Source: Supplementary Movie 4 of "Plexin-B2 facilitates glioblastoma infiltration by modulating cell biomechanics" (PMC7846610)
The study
The authors remove or overexpress Plexin-B2 in patient-derived human glioblastoma stem cell (GSC) lines and examine invasion in mouse brain transplants, and adhesion, responses to stiffness and movement in culture.

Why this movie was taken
It is part of the live-imaging tests of cell movement, here in line SD3. Three panels, left to right: control (Ctrl), Plexin-B2 CRISPR/Cas9 knockout (PB2-KO) and Plexin-B2 forced overexpression (PB2-OE). Cells are on laminin-coated glass-bottom dishes. Green is CellMask, a dye labelling the plasma membrane, so it shows cell outlines; it does not report Plexin-B2. The white circle, square and triangle mark cells selected for contour tracing. Images were taken every 3 min for 90 min on a Leica DMi8 microscope; the printed clock (hh:mm) runs from 00:00 to 01:30. Scale bars 50 µm.

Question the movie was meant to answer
Does changing the Plexin-B2 level affect how SD3 cells move and change their outlines over 90 min, and if so, how?

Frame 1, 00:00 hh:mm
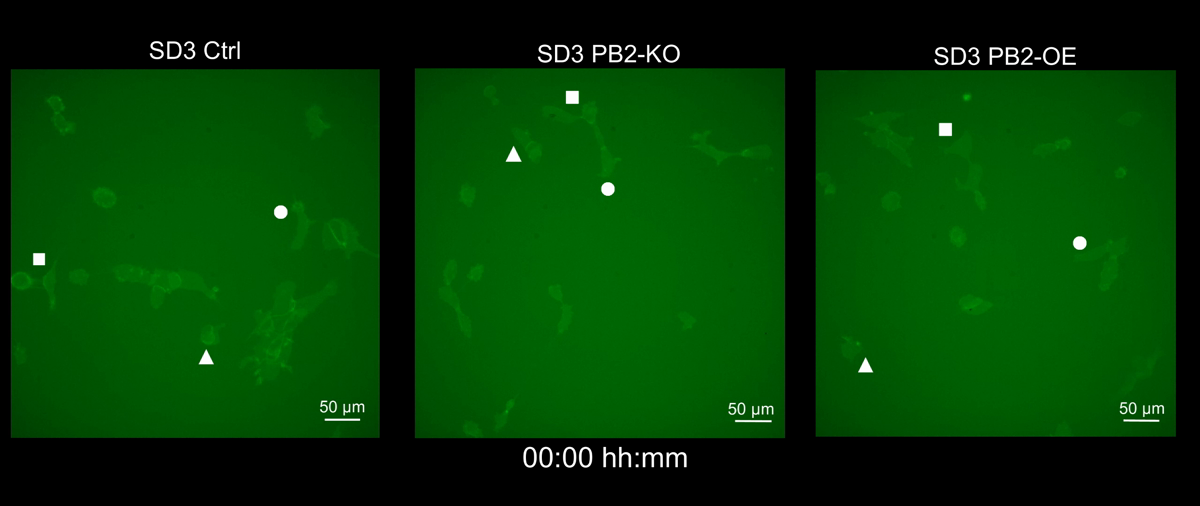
These glioblastoma stem cells crawl on laminin, the matrix protein their integrins grip. To move, a cell pushes out its front by actin polymerisation, anchors it through new adhesions, then uses actomyosin tension to pull in its rear. Plexin-B2, a receptor for class 4 semaphorins, is known from other work to act on this machinery: its intracellular domain restrains Rap-family GTPases, which support integrin adhesion, and it can recruit RhoGEFs that raise contractility. Removing or overexpressing it therefore asks whether its level shifts the balance between gripping, contracting and letting go.

At time zero the cells in all three conditions are attached and already mixed in shape, some rounded and compact, others stretched or bipolar with tapering processes. Control cells include a chain and a large cluster, where CellMask is brighter along lines and folds, probably because membranes of neighbouring cells meet or overlap there. A nearby control cell is broadly spread and extends a thin process. Several knockout cells are elongated and joined by narrow bridges or end-to-end contacts, while overexpressing cells are mostly scattered, some spread and some compact. These differences may simply reflect plating density and the chosen field; one still image cannot show speed, direction or which processes are advancing.

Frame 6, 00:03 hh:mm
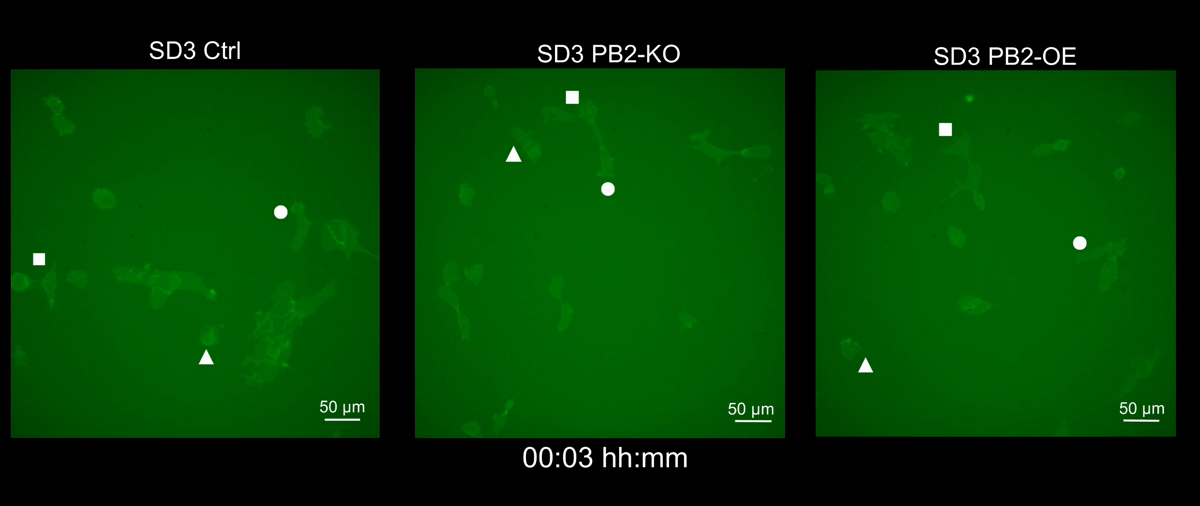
Over these three minutes the cells remodel their edges while their bodies stay essentially in place, as expected if membrane protrusions turn over faster than a cell can release its laminin adhesions and move its nucleus. In the control chain, the tapered tip at the free end draws into a more compact, brighter knob, and a small bright projection appears on the chain's upper margin, where two cells meet. CellMask marks membrane, so the brighter knob probably means membrane folding or piling up as the tip retracts or ruffles, presumably driven by local actin turnover and myosin tension.

Knockout cells remodel at least as strongly. The upper cell of the pair at the centre of their field opens from a compact body into a broad fan, its spread area growing from about 360 to 580 µm², and the small cell beside the left-hand group also flattens outward. Both probably push lamellae over fresh laminin. The narrow bridges between knockout cells stay intact, and most overexpressing cells keep their outlines, though the triangle-marked one ruffles along its upper margin. One interval is too short to link these differences to Plexin-B2, because edge activity is intermittent and varies from cell to cell.

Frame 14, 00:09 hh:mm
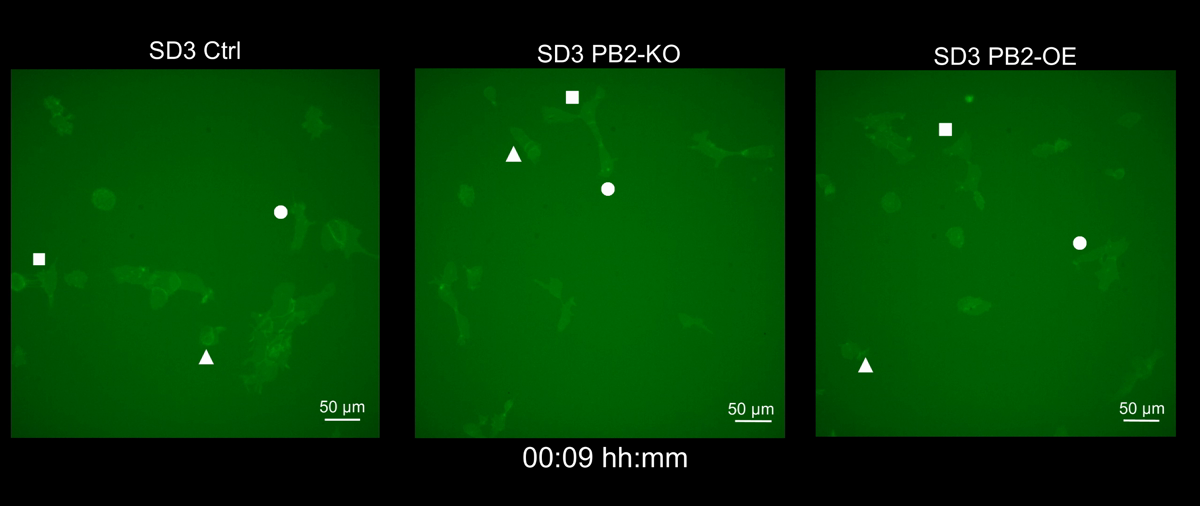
The glioblastoma cells keep reworking their edges while their bodies hardly move, so protrusion is running ahead of translocation. At the free end of the control chain, the compact knob opens by 00:06 into a broader, uneven, membrane-rich edge that reaches past the chain's tip by 00:09. This reversal favours ruffling over the steady retraction I suggested earlier: actin probably pushes out membrane that folds back when it fails to anchor to laminin. The chain's upper projection meanwhile shrinks to a small bright spot, and the triangle-marked control cell extends a short, flared process from its upper side.

Knockout cells extend too. The isolated small cell on the lower right of its field grows a thin tapering process that takes it from about 28 to 50 µm long, and the upper cell of the group beside the square sends a new process upward. Among overexpressing cells, the triangle-marked one takes in the ruffles along its upper margin and by 00:09 pushes out a flared process on another side, a switch of active edge, while a rounded cell toward the upper right buds a first short protrusion. Most of its neighbours change less. Six minutes of intermittent edge activity cannot yet be assigned to Plexin-B2.

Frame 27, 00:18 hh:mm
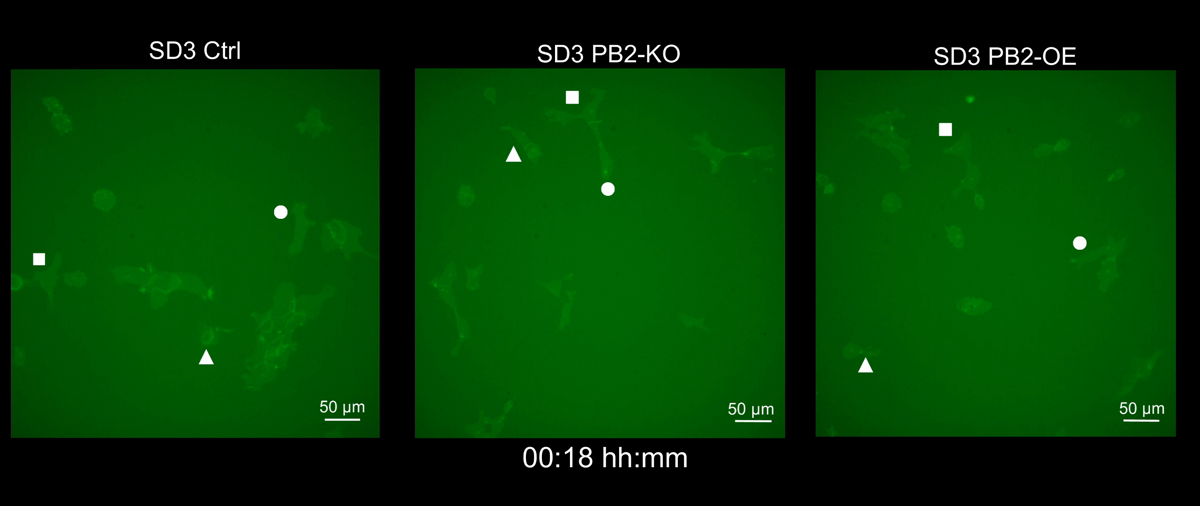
Control cells keep sampling their surroundings without committing to travel. The membrane-rich edge at the chain's free end splits, flares at 00:15 and is compact again by 00:18, near where it began. This repeated cycle supports ruffling, with actin-driven protrusions folding back when laminin adhesions fail to hold them. Similar projections come and go where two cells of the chain meet, and by 00:18 a second one stands on the neighbouring cell's margin.

The triangle-marked control cell behaves differently: its short, flared process narrows, then lengthens into a thin strand reaching toward the large cluster while its body stays put. An actin-rich exploratory process seems likelier than a retraction fibre, since the cell has not moved away from its tip.

The isolated knockout cell keeps its thin extension, only slightly shortened, so that process has probably gained some adhesion. At the lower edge of the knockout field two separate cells reach each other by 00:12 and join around a gap. The triangle-marked overexpressing cell lengthens its process to about the length of its body. No condition shows clear body translocation yet, so Plexin-B2's effect on movement remains unresolved.

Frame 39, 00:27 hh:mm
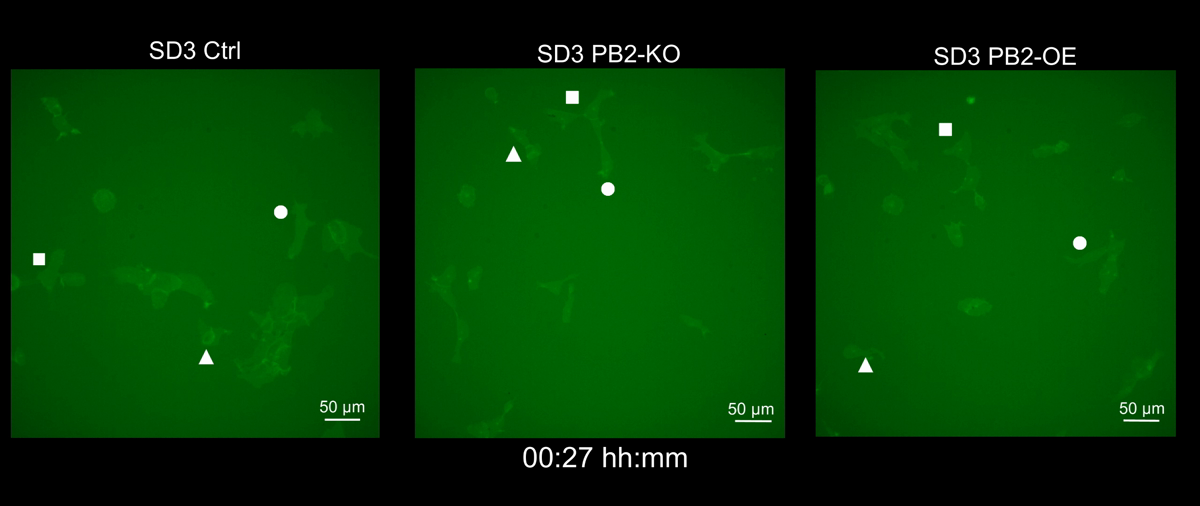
The control cells now turn some of their probing into spreading. At the large cluster's lower margin, the membrane opens from a narrow end into a broad, smooth sheet by 00:27. This is probably a lamella, pushed out by branched actin and held by new laminin adhesions, unlike the ruffles that fold back. The chain's free end shifts its activity instead: its bright knob shrinks by 00:21, a lobe extends toward the triangle-marked cell at 00:24, and it is compact again by 00:27. The projections where two chain cells meet collapse into a bright fold, then a small spot.

The triangle-marked cell's strand shortens by 00:21 and partly re-extends, supporting an exploratory process over a passive retraction fibre.

Among knockout cells, the isolated small cell widens the tip of its standing process into a bright, forked end. Overexpressing cells are active too: the compact cell near the centre pushes out a ragged front from one side, its spread area rising to about 800 µm² at 00:24, and the triangle-marked cell's process curves and ruffles without retracting. All three conditions can therefore remodel their edges; any Plexin-B2 effect would have to lie in the extent or persistence of this activity.

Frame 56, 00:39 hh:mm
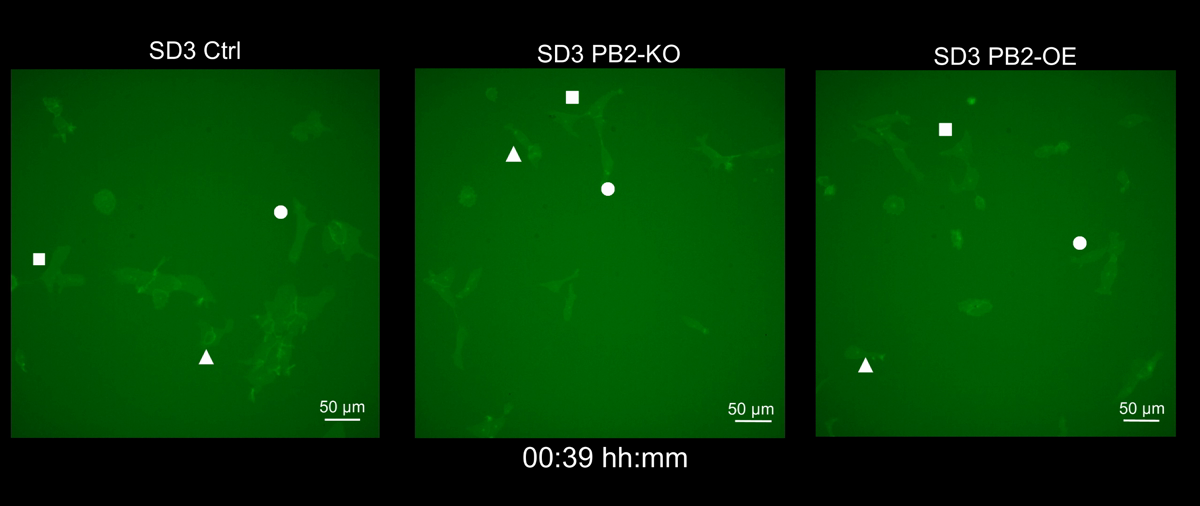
The control cluster now withdraws the sheet I described as probably held by new laminin adhesions; those adhesions were evidently weak or short-lived. Still broad at 00:30, the sheet narrows from 00:33 and by 00:39 is a slender, bright-tipped tail. Its edges probably let go and were pulled in by actomyosin tension while the tip stayed attached, gathering membrane into folds.

Protrusion continues elsewhere in the controls. Where two chain cells meet, the small spot grows into a long, flared process by 00:36, in line with a bright fold along their boundary, and begins to shorten by 00:39. The triangle-marked cell's strand widens into a curved lobe. The control cell beside the square meets its small neighbour, and the two stay joined.

Knockout links thin instead. At the upper right, the bridge between two cells stretches to a thread and parts by 00:39 as the outer cell draws away. At the left, the strand tying the lower cell to the group above also narrows, while a small neighbour lengthens close by without clear contact. Among overexpressing cells, the central one pulls its ragged front into a bright fold by 00:30 and keeps shrinking. That fits raised contractility or lost adhesion, but one cell cannot show that Plexin-B2 causes it.

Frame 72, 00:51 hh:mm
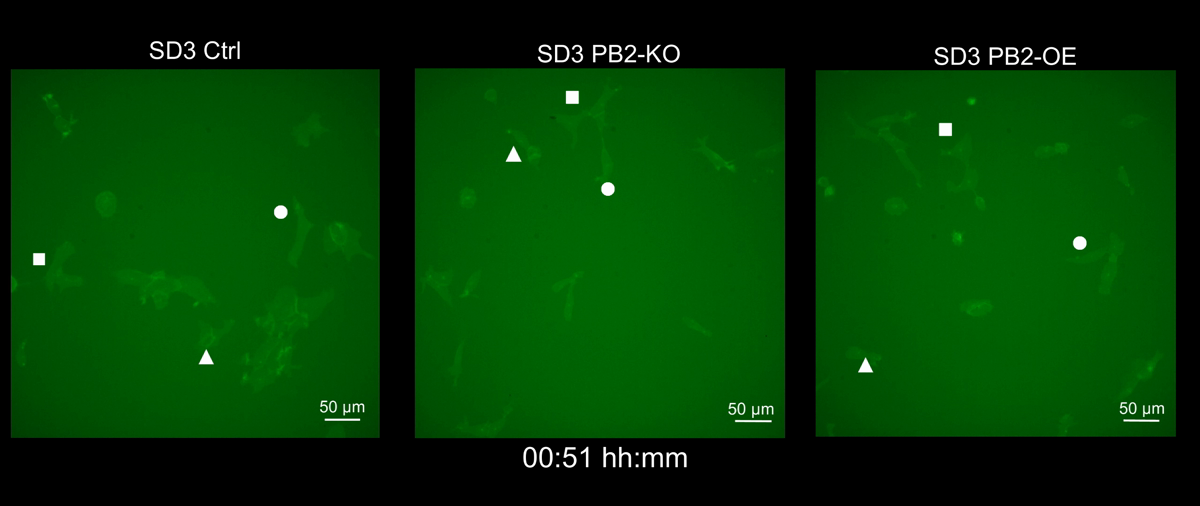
Knockout cells now lose a second link, and one begins to travel. By 00:42 the thinned strand at the left of their field has broken, and the freed lower cell crawls away with its leading end toward the cells at the field's lower edge. Its body advances about 25 µm in 12 minutes with a lobed, splaying front, so traction at the front probably overcame the remaining contact. In the centre of the field, two knockout cells do the reverse: the lower one extends its upper end until by 00:51 it meets the neighbour lying across it, and CellMask brightens where they touch, probably because their membranes overlap. Contacts are therefore both broken and made without Plexin-B2.

The control cells complete another round of extension and withdrawal, with little net travel. The cluster's slender tail shortens after 00:42 and is absorbed into a blunt, uneven margin by 00:51. At the chain's cell-cell contact, the flared process collapses into a bright fold by 00:42, then flattens into a low cap, probably as actin support is lost and membrane is taken back. The triangle-marked cell keeps its lobe extended toward the cluster, suggesting steadier adhesion there.

The compact overexpressing cell becomes smaller and rounder, fitting continued contraction or weakening adhesion. Elsewhere in that field, a cell of the group to the left of the square draws out into a long, narrow form.

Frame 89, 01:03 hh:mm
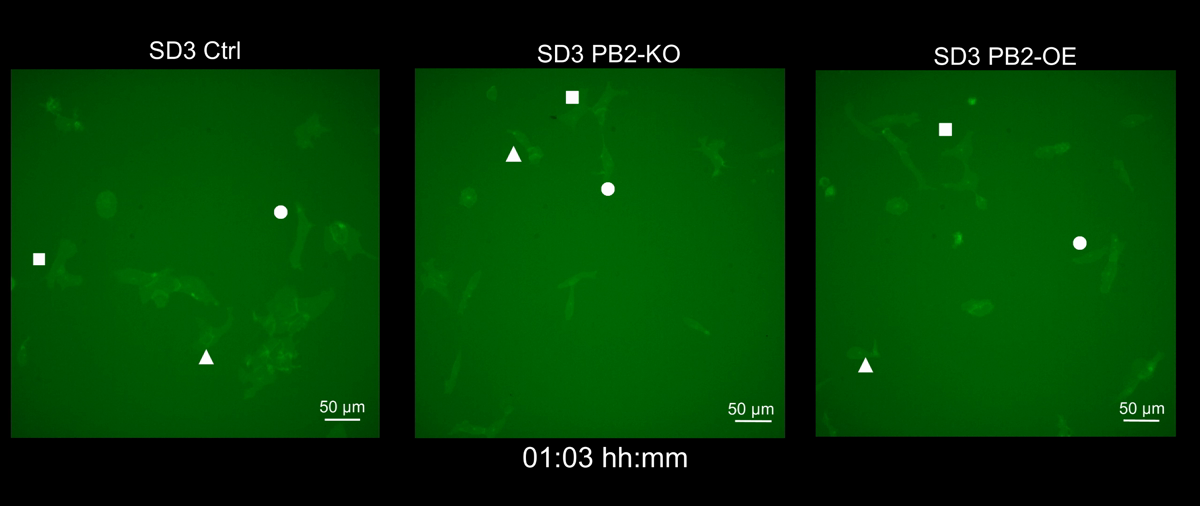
The control cells repeat their protrusion cycle, and one exploratory process now bends away from the cluster it had approached. At the chain's cell-cell contact, the low cap sends out a long process by 00:57, then collapses into a bright fold and spot by 01:03. Its return at the same site suggests a lasting local focus of actin assembly whose protrusions fail to gain stable laminin adhesion.

The triangle-marked cell's lobe thins and hooks toward the chain as the chain's free end tapers toward it; they come close, but contact is unclear. The lobe's thinning weakens my suggestion of steadier adhesion. Within the cluster, a gap widens between upper and lower cells, probably through loosened contacts or opposing traction, while the lower margin again extends a smooth lobe.

Among knockout cells, the freed cell low on the left keeps crawling toward the lower group, about 18 µm in these 12 minutes, and the central pair stays joined with a bright overlap. The elongated cell at upper right becomes flared and branched, with a new lobe at its upper end. Overexpressing cells also extend: near the square, two groups send tips toward each other across a gap that still separates them, and the once-rounded cell toward the upper right has become a spindle about 50 µm long. This selective view cannot establish a Plexin-B2 effect.

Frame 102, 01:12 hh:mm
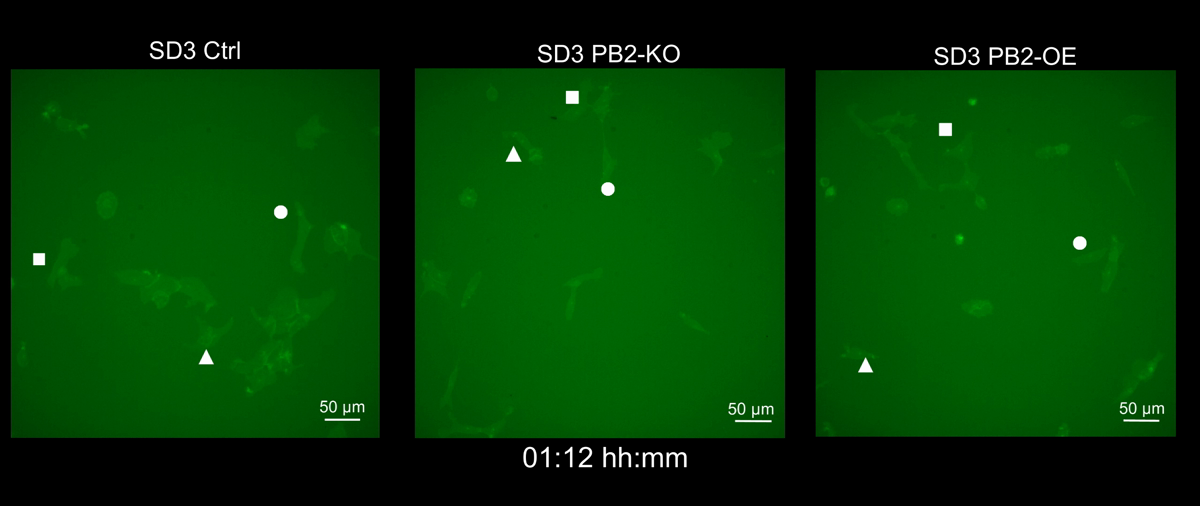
A knockout cell now organises its edge into something closer to a front and rear. The branched cell at the upper right of the knockout field enlarges the lobe at its upper end from 01:06 and by 01:12 carries a broad, smooth fan there, with the rest narrowed to a tail. This probably means one branched-actin lamella has outcompeted the scattered protrusions, but its body has not clearly travelled, so this is polarisation rather than demonstrated migration. The cell low on the left does migrate: its body moves about 17 µm in nine minutes toward the lower group, front and rear advancing together.

The isolated small knockout cell starts a new process at the end opposite its old one. Near the circle, another smooths its ragged lower end into a wedge, while a thin strand still links it to the cell above. That persistent link suggests a tether under tension, either a shared contact or a retraction fibre.

In the controls, the chain's free end becomes blunter, with no sign of lasting contact with the triangle-marked cell. The compact overexpressing cell rounds further, and near the square the two approaching tips come within roughly 10 µm of each other. Loss of Plexin-B2 clearly does not abolish protrusion, but whether it alters persistence remains open.

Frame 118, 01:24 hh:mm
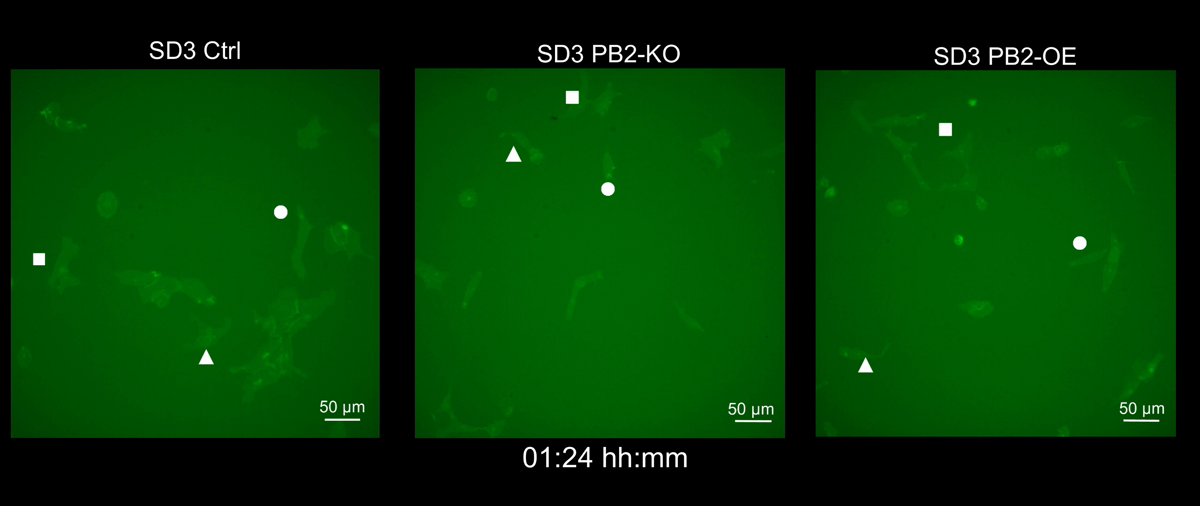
A migrating knockout cell reaches its neighbours. The long cell low on the left of the knockout field advances about 27 µm in 12 minutes and its front meets the group at the field's lower edge at about 01:18, while its upper end draws in by nearly 40 µm. Front and rear move the same way, so this is whole-cell travel, and the faint thread it leaves behind is probably a retraction fibre still stuck to laminin. Adhesions at the rear were probably released under actomyosin tension.

Above the circle, the wedge-shaped knockout cell forks by 01:15, then pulls the side branch back. By 01:24 it is compact, with membrane gathered in a bright fold at its lower end; the strand to the cell above is no longer clear, so the tether has probably thinned or released. The slender cell likewise gathers membrane at its lower tip, and the joined central pair straightens into a more end-to-end line.

Control cluster cells keep reshaping their margins and gaps in place. The triangle-marked overexpressing cell grows ruffles at the end opposite its first process and becomes bipolar, while the small rounded cell stays rounded. Knockout cells can therefore protrude, retract and migrate, but these examples do not show a Plexin-B2-dependent rate.

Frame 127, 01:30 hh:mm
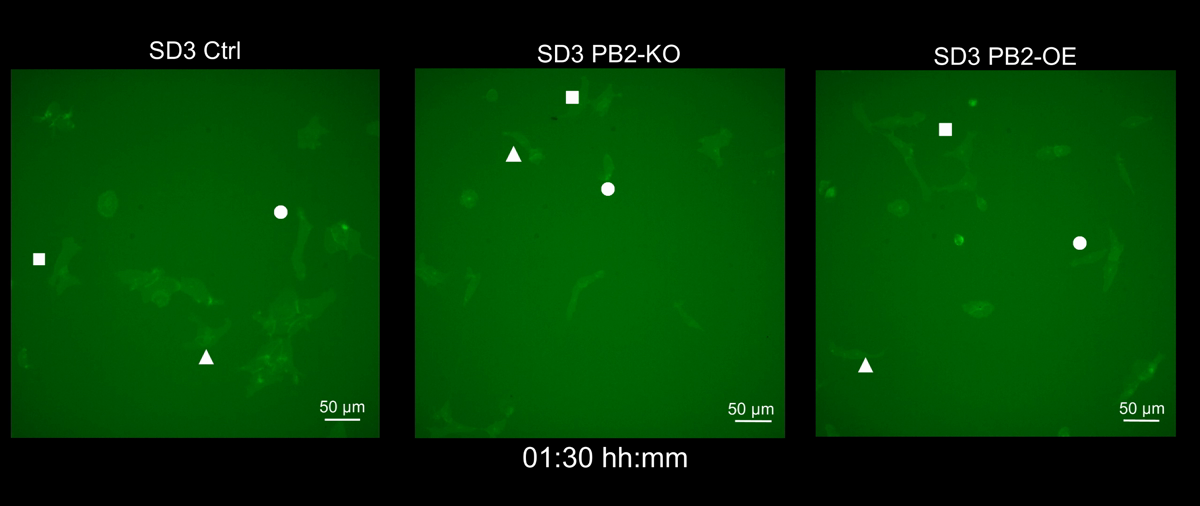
A knockout cell switches its active end in the last six minutes. The slender cell at the left had membrane gathered at its lower tip; by 01:27 its upper tip also brightens, and by 01:30 that end opens into a forked process while the lower knob disappears. Actin-driven protrusion has probably shifted to the opposite pole, so its polarity is not stable. In the joined central pair, the upper cell gathers its free end into a bright tip, then extends it as a smooth taper. At the lower left, the cell that has migrated draws its upper end closer still to the group it has joined.

Control cells still remodel within the chain and cluster, and the small compact overexpressing cell stays rounded. The overexpressing cells near the square bring their tips to within a few micrometres, at or near contact, and the triangle-marked cell is now drawn out in both directions. Over 90 minutes all three conditions change their edges while most bodies travel little, the clearest exception being the knockout cell that moved over 100 µm. The movie shows no consistent Plexin-B2-dependent difference in speed; that needs contour tracing across many cells.

